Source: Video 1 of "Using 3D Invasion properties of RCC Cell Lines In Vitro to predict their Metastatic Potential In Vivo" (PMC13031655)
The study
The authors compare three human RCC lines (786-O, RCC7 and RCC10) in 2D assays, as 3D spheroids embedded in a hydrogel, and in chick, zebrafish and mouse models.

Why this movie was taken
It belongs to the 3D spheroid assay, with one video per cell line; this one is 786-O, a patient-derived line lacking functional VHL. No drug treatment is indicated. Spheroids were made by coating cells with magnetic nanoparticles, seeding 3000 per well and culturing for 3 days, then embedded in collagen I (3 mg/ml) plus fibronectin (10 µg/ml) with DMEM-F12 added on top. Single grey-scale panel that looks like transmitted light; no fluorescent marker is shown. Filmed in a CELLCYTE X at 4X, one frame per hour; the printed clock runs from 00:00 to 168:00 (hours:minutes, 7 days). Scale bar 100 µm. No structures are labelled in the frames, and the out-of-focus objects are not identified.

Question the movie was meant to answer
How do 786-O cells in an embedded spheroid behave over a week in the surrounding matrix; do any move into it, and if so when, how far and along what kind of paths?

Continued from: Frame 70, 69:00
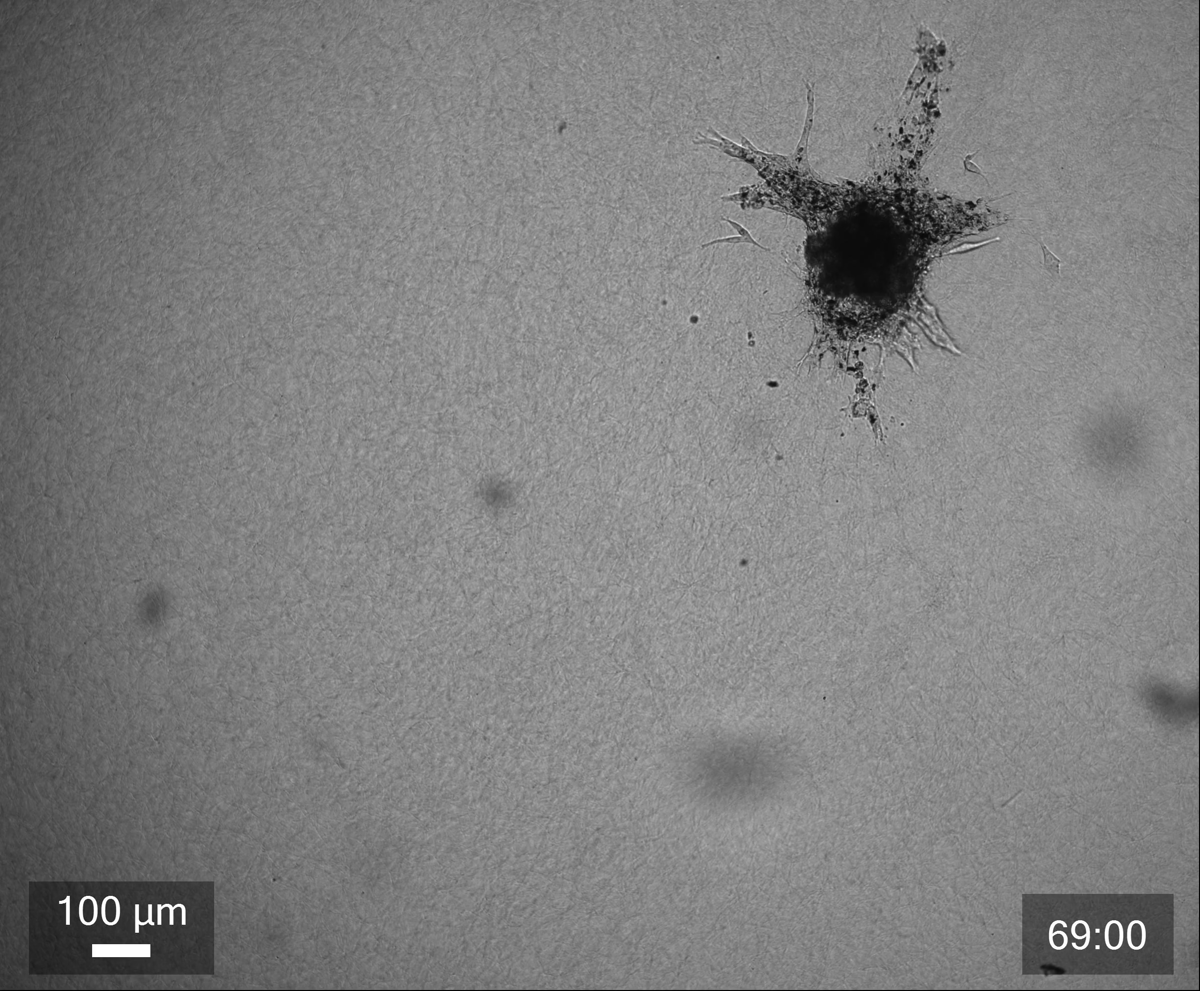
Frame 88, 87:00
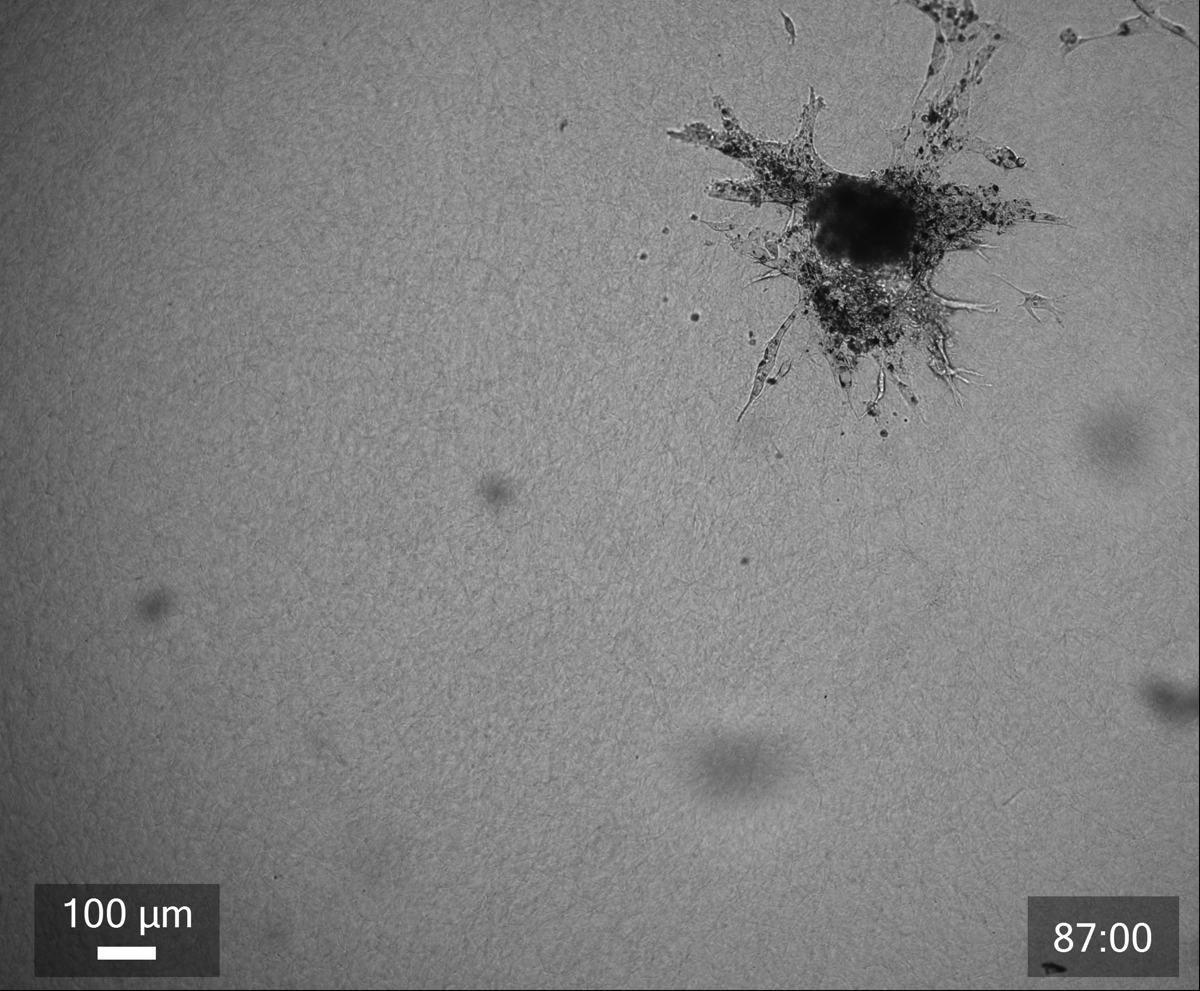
The 786-O cells are now invading mainly along one dominant route. The top prong leaves the field by 72:00 and sends a granular side branch that advances roughly 40 µm/h between 75:00 and 81:00, reaching the field edge by 84:00, over 500 µm from the core. By 87:00 it has thinned to a cell chain that looks separated from its parent prong, probably because leaders outpaced followers and stretched their junctions.

The dense core shrinks from below: its upper edge rises about 30 µm against fixed gel specks, but its lower edge recedes about 75 µm as the translucent gap widens, so the cells there are probably spreading or leaving, and the upper prongs may pull on the rest. The gel stops moving inward and after 78:00 eases back by 1-2 µm, so net traction on the matrix has passed its peak.

Movement still reverses: the slender cell beyond the right-hand prong turns back and rejoins it by 73:00, and the old underside strand collapses by 75:00, leaving dark fragments, while a new spindle strand of about 220 µm forms nearby. A loose cell beside the top prong rounds at 72:00, and two elongated cells lie there by 75:00, consistent with division. A branched cell leaves the lower right flank by 87:00.

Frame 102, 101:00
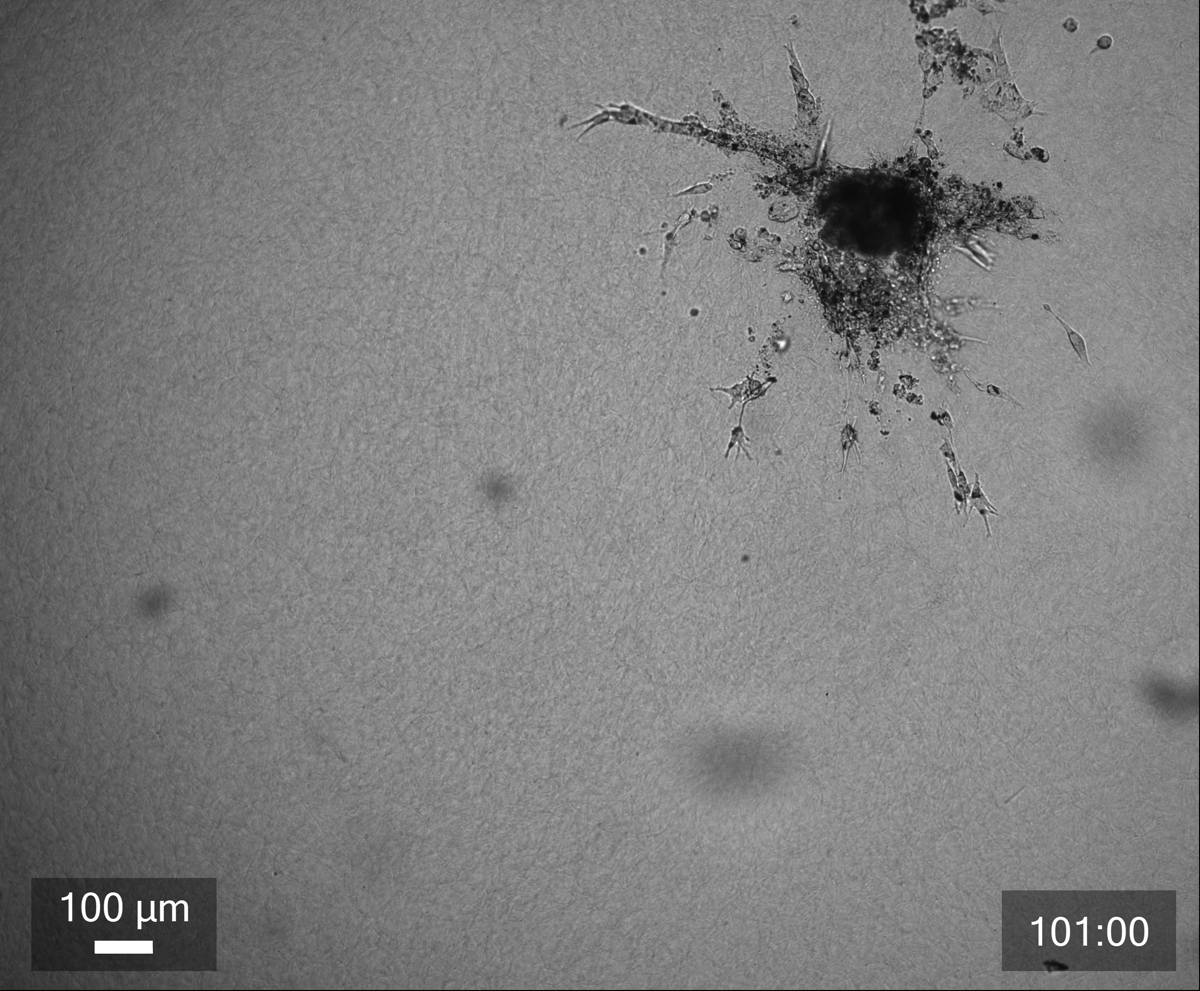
The 786-O cells are now shifting from connected strands to detached groups and single cells. On the underside, a strand separates by 94:00 and then travels as a file of a few cells at roughly 10-15 µm/h, ending about 500 µm from the core. Its forked front suggests that leaders still grip collagen while followers stay coupled, so invasion can remain collective without an anchor. The neighbouring strand loses its stalk after about 96:00, and by 101:00 its end has opened into two branched cells. Left-flank prongs also break into spindle and rounded cells.

The upper-left prong is the exception: it advances about 150 µm after 92:00 while staying joined, reaching about 400 µm, probably fed by followers.

The top route no longer dominates: its trunk thins to a thread, stranding a granular cluster. Rounded cells appear along its side chain by 92:00, and two remain visible at 101:00. Rounding seen so repeatedly suggests lost matrix grip or cell death rather than mitosis alone, so junction stretching may not fully explain the break-up noted at 87:00.

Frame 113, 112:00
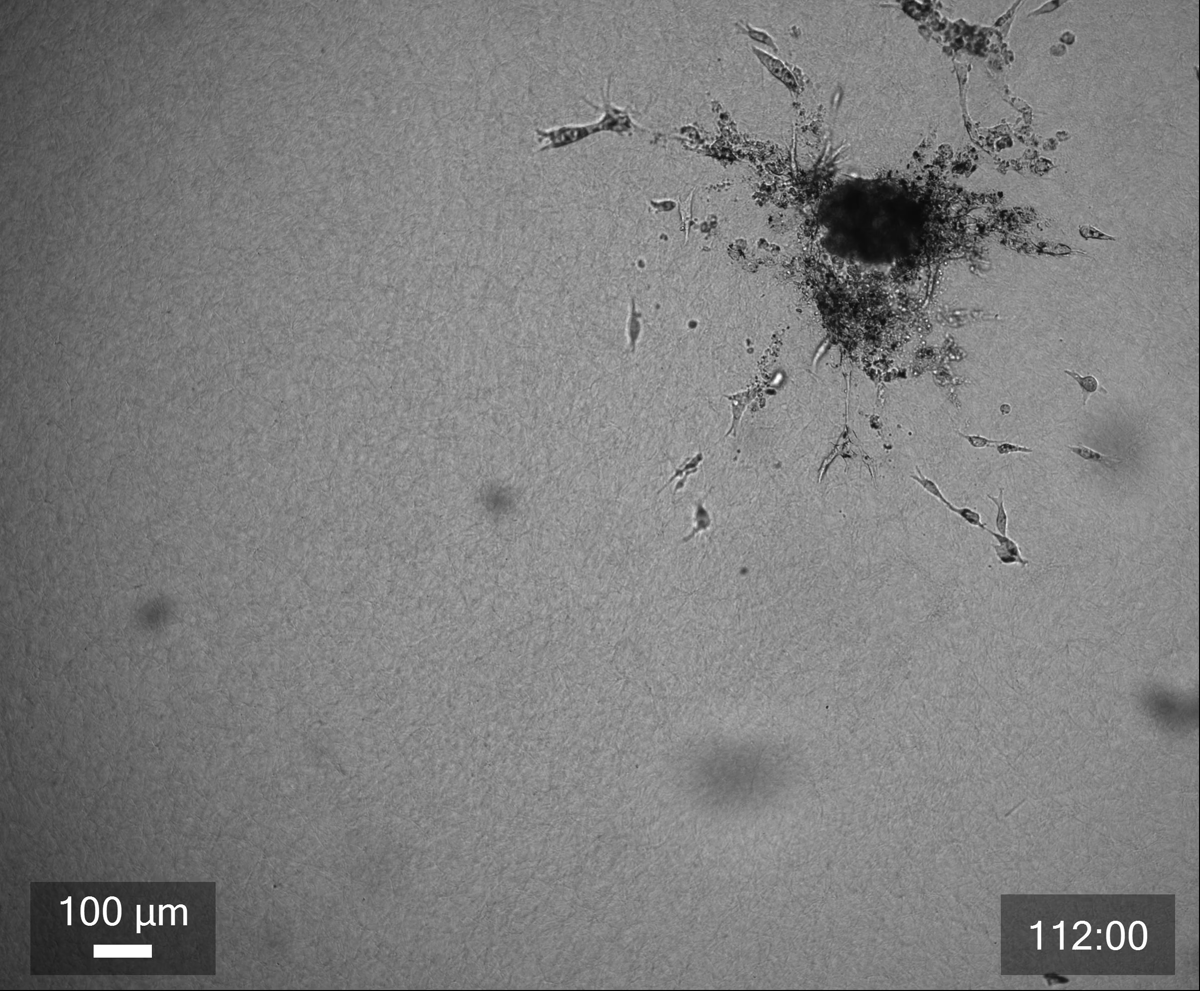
The 786-O cells are continuing to scatter, as leaders repeatedly outrun or drop their followers. The upper-left prong, the last robust connected strand, thins behind its leading cluster by about 106:00; that cluster then moves roughly 45 µm farther, leaving only a faint thread to the granular stalk. Nearby, two spindle cells come off the end of a short prong above the core after 108:00. On the lower left, a branched cell travels about 130 µm, near 12 µm/h, so single cells can also migrate persistently.

Cell-cell contact remains reversible: the detached underside file bunches, splits around 105:00, bunches again, and by 112:00 is a linked chain. It gains only about 60 µm, perhaps because regrouping costs time.

Rounding is not always terminal. Beside that file, a cell rounds at 108:00, re-spreads by 110:00, and two thread-linked cells lie there by 112:00, consistent with division, though a neighbour could have joined it. The dense core barely changes, so dispersal is probably drawing mainly on cells already outside it.

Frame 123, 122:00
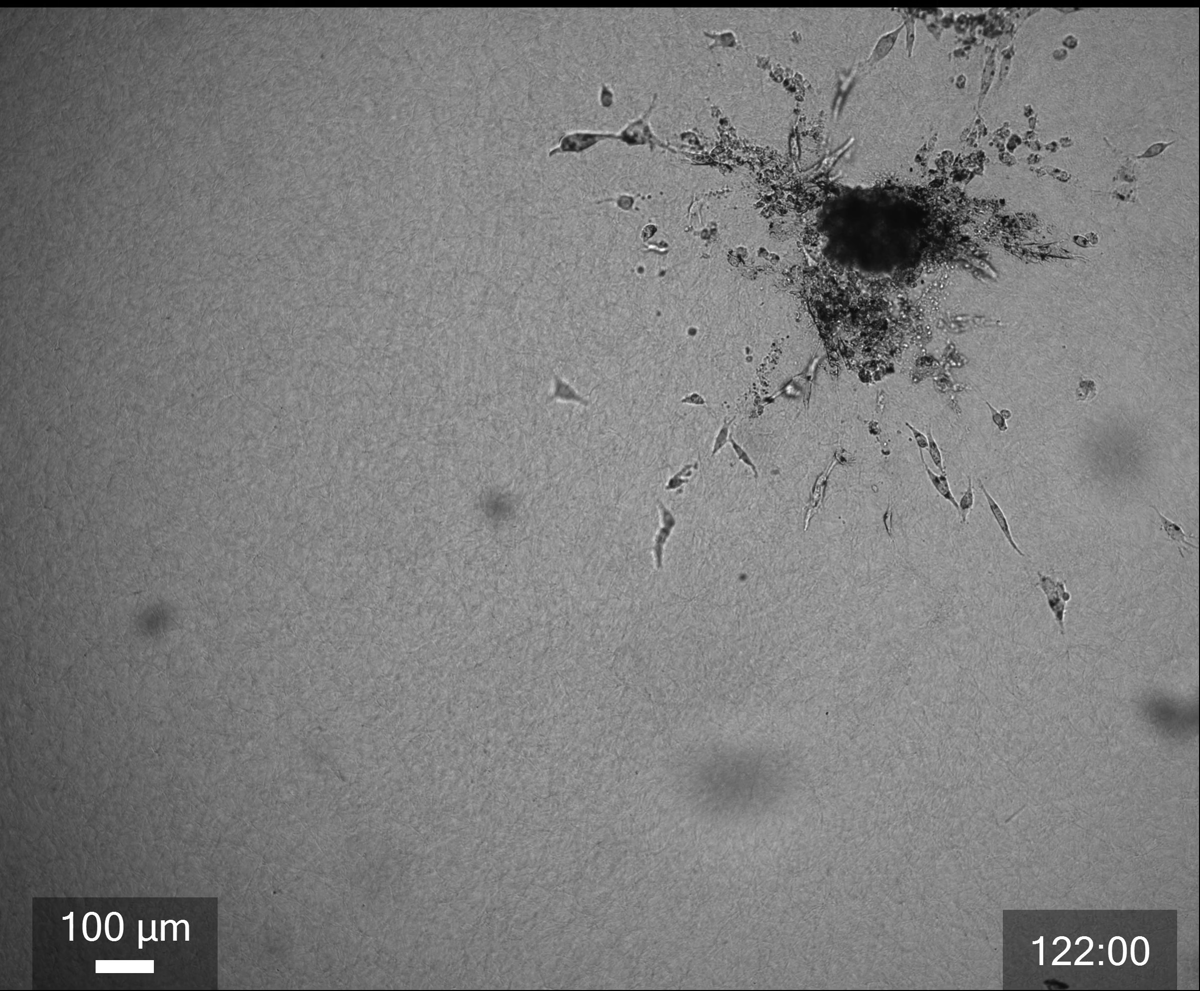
The 786-O cells are spreading farther as small groups that keep exchanging partners, while some lone cells travel as fast as any file. In the detached underside file, the front cell draws its link to the next cell into a thread by 117:00 and runs free by 119:00. It gains about 100 µm, reaching roughly 680 µm from the core. Behind it, followers bunch and realign as spindles on the same heading, apparently joined by a neighbouring cell, so the shared route may persist as a collagen track without continuous junctions.

A solitary cell on the lower left covers about 150 µm, turning as it goes. By contrast, the upper-left leaders stall: the cluster releases a small spindle cell near 119:00, and the rest opens into two thread-linked cells.

Not every scattered cell keeps its grip: several right-hand cells round up, and a spindle above the core is replaced by granular beads, suggesting death or fragmentation. On the lower left, rounded cells at 120:00 give way to two adjoining spindles, compatible with division or re-spreading. The core is unchanged.

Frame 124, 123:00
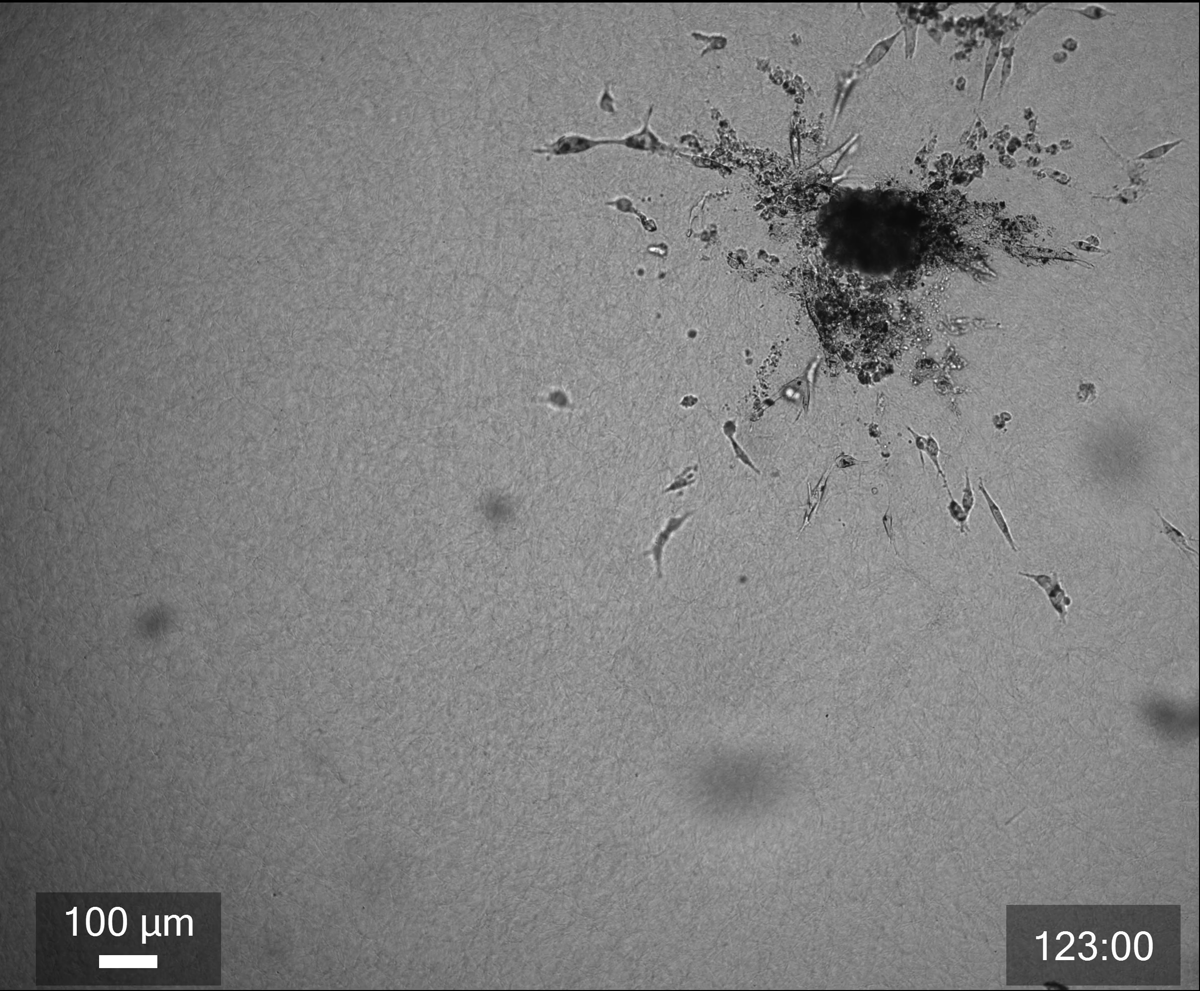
The 786-O cells are moving by alternate stretching and recoil, so the detached files advance unevenly. In the underside file, one follower's body moves roughly 50 µm into the position of its own front tip, while its rear is drawn into a beaded thread still joined to two cells behind. This fits a nucleus and cytoplasm pulled forward by actomyosin along fibres the tip already grips, with the rear adhesion slow to release. The cells ahead gain no ground; the front one only sends out a new side branch, which lets followers close up.

The upper-left leader pushes out again by about 20 µm, stretching its neck to the next cell, so its stall was a pause. Left of the core, two separate cells are now linked.

Grip also fails quickly: the fast lower-left migrant has rounded, as has one of the two adjoining spindles. Mitotic entry or temporary loss of adhesion could explain either. The core is unchanged.

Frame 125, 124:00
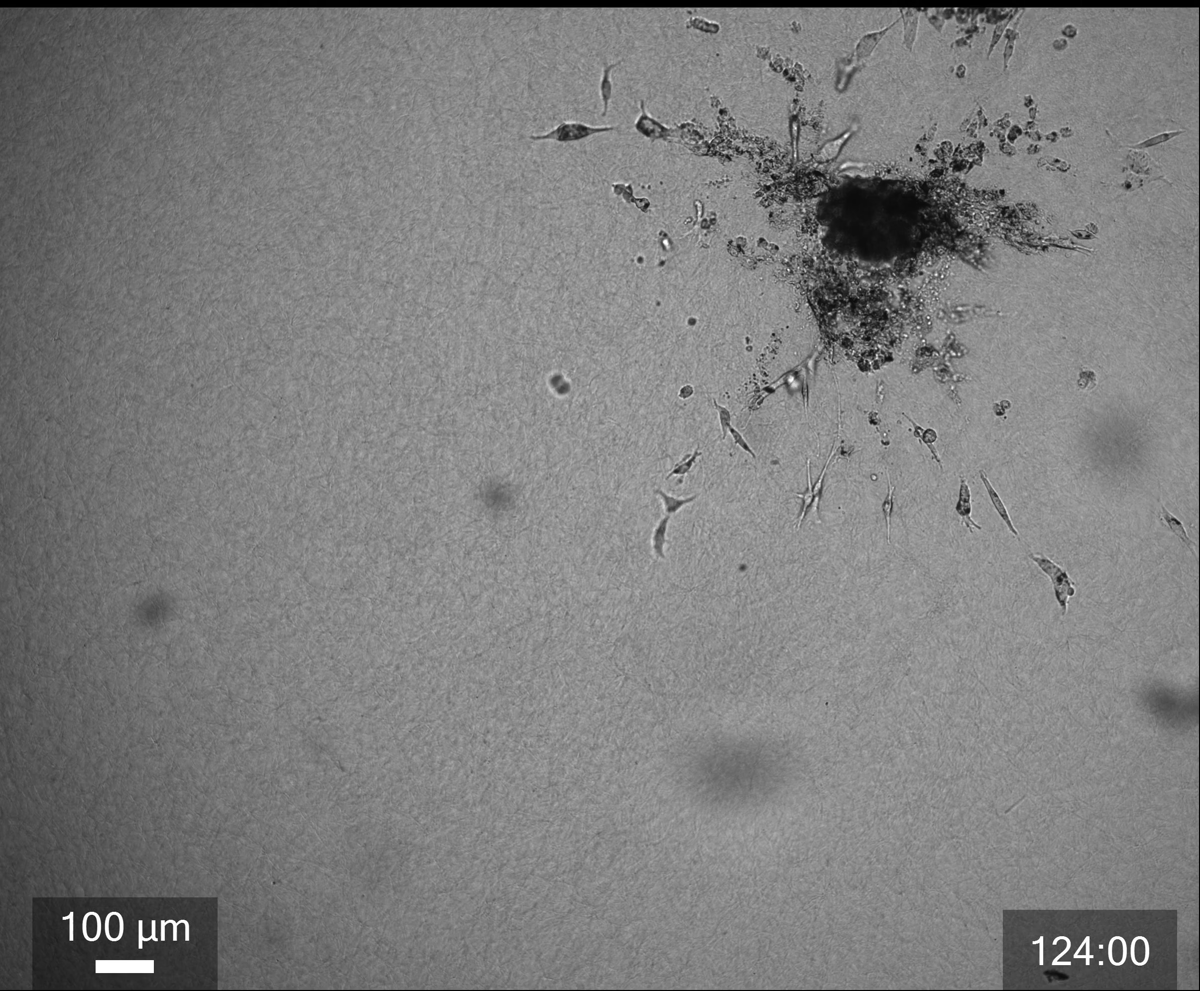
The 786-O cells are releasing the links they stretched an hour ago. The upper-left leader's neck is gone: the leader keeps a short rear tail but gains no ground, while the cell behind shortens against its stalk. This suggests that tension broke their contact and each end recoiled. In the underside file, the beaded thread also disappears, leaving the follower free with a forked front. Its close neighbour can no longer be told apart from it, and one of the two cells left behind has rounded.

The roundings at 123:00 now appear to have different causes. The fast lower-left migrant has become two-lobed, consistent with cytokinesis, so it may have paused to divide. The rounded partner of the adjoining pair has re-spread into a spindle without visible daughters, favouring a brief loss of grip. The linked pair left of the core bunches together, so contraction does not always break a contact. The core is unchanged.

